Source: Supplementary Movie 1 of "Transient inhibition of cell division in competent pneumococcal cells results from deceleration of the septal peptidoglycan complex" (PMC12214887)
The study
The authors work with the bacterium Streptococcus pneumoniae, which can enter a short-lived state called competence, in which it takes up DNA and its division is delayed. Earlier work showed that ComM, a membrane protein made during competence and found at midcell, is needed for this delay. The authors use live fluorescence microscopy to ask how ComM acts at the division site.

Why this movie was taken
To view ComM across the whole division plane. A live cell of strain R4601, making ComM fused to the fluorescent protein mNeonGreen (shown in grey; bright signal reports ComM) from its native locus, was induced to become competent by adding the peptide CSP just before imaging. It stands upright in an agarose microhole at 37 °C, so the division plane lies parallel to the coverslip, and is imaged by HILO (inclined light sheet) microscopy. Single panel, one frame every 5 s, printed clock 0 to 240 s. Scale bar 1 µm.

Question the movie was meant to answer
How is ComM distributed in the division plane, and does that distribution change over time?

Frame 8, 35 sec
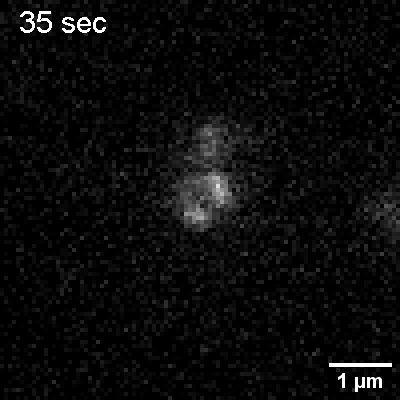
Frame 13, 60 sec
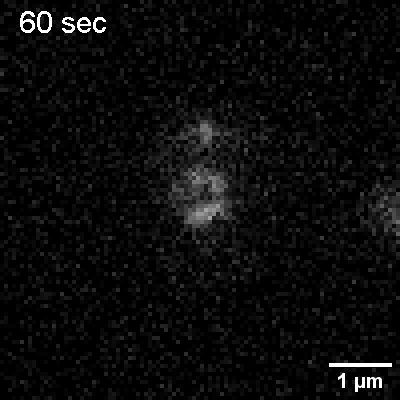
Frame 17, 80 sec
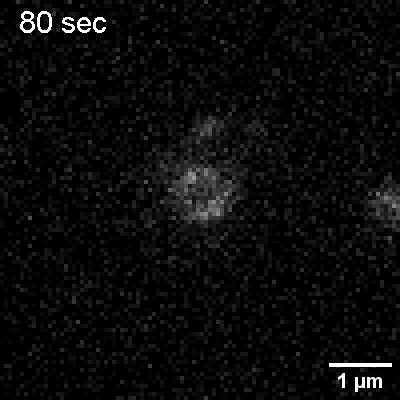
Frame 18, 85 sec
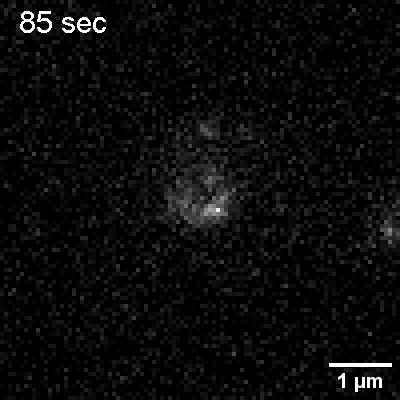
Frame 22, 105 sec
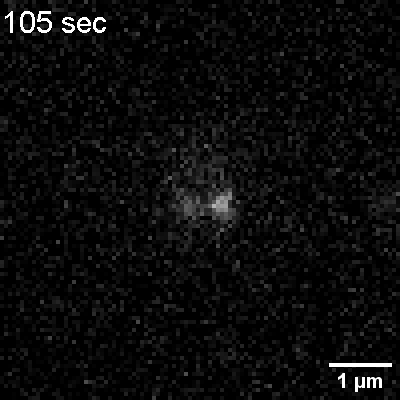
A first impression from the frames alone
Slow one-way run of a ComM concentration over about a third of the rim, then a stop. Seen: the bright part starts opposite the outside spot at 50 s, stretches into an arc at 60 s, and is compact at successive intermediate positions at 85, 95, 100, 105, 115 and 120 s. It then holds the same place to 150 s, covering about 0.6 µm in 70 s (8-9 nm/s). Established: septal synthase and FtsZ averages cited in the notes for pneumococcus are faster (22 and 31 nm/s). Inference: ComM may ride a slower or intermittently paused wall-synthesis complex, which could be how it reaches the division machinery. Identity is uncertain through the dim, even ring at 70-75 s.

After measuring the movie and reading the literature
Slow one-way ComM run around the division ring
In one upright competent pneumococcal cell, a patch of the division-delaying protein ComM moves smoothly along the division ring at about 8 nm per second for at least 35 seconds and then holds its place for about 30 seconds; the slow travel is what the paper already reports, while the hold is a single unexplained case.

ComM is the competence protein that delays division in pneumococcus. The first reader saw one ComM patch creep round a third of the ring and stop. This is one event in one upright cell, and no other upright movie is supplied.

What is missing or went against it comes first. At 70-80 s the patch is barely above the rim, and in two of those three frames the brightest point is elsewhere. So the full 70 s run is a join of two parts. Fixed sites lighting in turn are hard to exclude: scores of average brightness along a track were often matched by simulated blinking sites, and three fixed sites fit the pixels as closely as a moving spot, though with more parameters. Fixed cells, two colours and wall-synthesis inhibition cannot be tested with these files.

What survives is the smoothness of the clear part. From 85 to 120 s, in 8 of 8 frames, the brightest angle moves one way at 1.5 degrees per second with about 4 degrees of scatter. Blinking-site simulations did this in at most 5 of 300 trials per setting, while a planted bright run was found in 68 of 100; dim runs are mostly missed. Fitted positions give about 8 nm/s, and the earlier part at 50-65 s has the same slope. The ring does not drift enough to explain it. From 120 to 155 s the bright place does not move, but it fades and other patches are nearby, so whether the same patch is still there is about even.

The slow speed is the paper's own finding. It cites this movie for patches moving round the circumference and reports 9.9±2.8 nm/s in upright cells and 12.2±5.3 nm/s in horizontal ones. Its montage seems to show this cell but ends at 81 s. PBP2x and FtsW slow to similar speeds in competent cells, and methicillin slows ComM. The reader's suggested ride on a slowed wall-synthesis complex is therefore supported by the paper, not by this movie. Nothing seen here bears on how ComM reaches the machinery.

The hold is what the paper leaves out: a search of its text found no passage on stopping. The nearest known case is B. subtilis PBP2B, where 12% of processive runs end in immobility, lasting about 48 s on average. One possible pause cannot extend that to ComM.

Verdict: a real example of the paper's reported motion, with an inferred start and an unproven pause. The next test is single-molecule ComM in many upright competent cells, scoring immobile intervals with and without methicillin.

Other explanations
1) Fixed sites brightening in turn. For: dim gap; three sites fit as well in raw residual; the ridge scores do not exclude it. Against: position smoothness. About 0.15 for 85-120 s, 0.35 for linking across the gap.
2) Cell drift, rotation or tilt. Against: ring centre stable, other patches do not turn with it. About 0.03.
3) Noise or bleaching. Bleaching is real (cell mean 43 to 22) but cannot move a spot; phase-randomised data never match. About 0.02.
4) FtsZ-driven motion. Against: FtsZ about 30 nm/s. About 0.03.
5) The hold is a second patch or overlap. For: other patches are present at 140-155 s, signal is fading. About 0.5.

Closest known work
Nearest: PMC12214887 (opened, source): same protein, same view, same movie, matching speed; left over is only this cell's hold. PMC10994842 (opened, B. subtilis PBP2B single molecules): about 13 nm/s, 12% of processive runs end by becoming immobile, immobile lifetime about 48 s; same run-then-stop kind, but another protein and species and single molecules. PMC6386697 (opened): pneumococcal FtsZ about 32 nm/s in microholes, PBP2x:FtsW movement; no ComM. PMC10994846 (opened): S. aureus FtsW/PBP1/DivIB directional motion driven by wall synthesis. PMC5696345 (abstract only): ComM delays division.

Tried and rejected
Ridge-brightness score: passed shuffles but failed against blinking sites, so dropped as evidence against hopping. Moving-minus-static score: underpowered (9 of 30 planted runs), dropped. Position-smoothness test with planted control: kept. Fixed-site fits: two sites worse, three nearly equal. A possible second sweep at frames 34-38: too weak to count. Edge dwells in Movie 2 as pauses: rejected because of projection. A check failed on a software argument and gave no result.

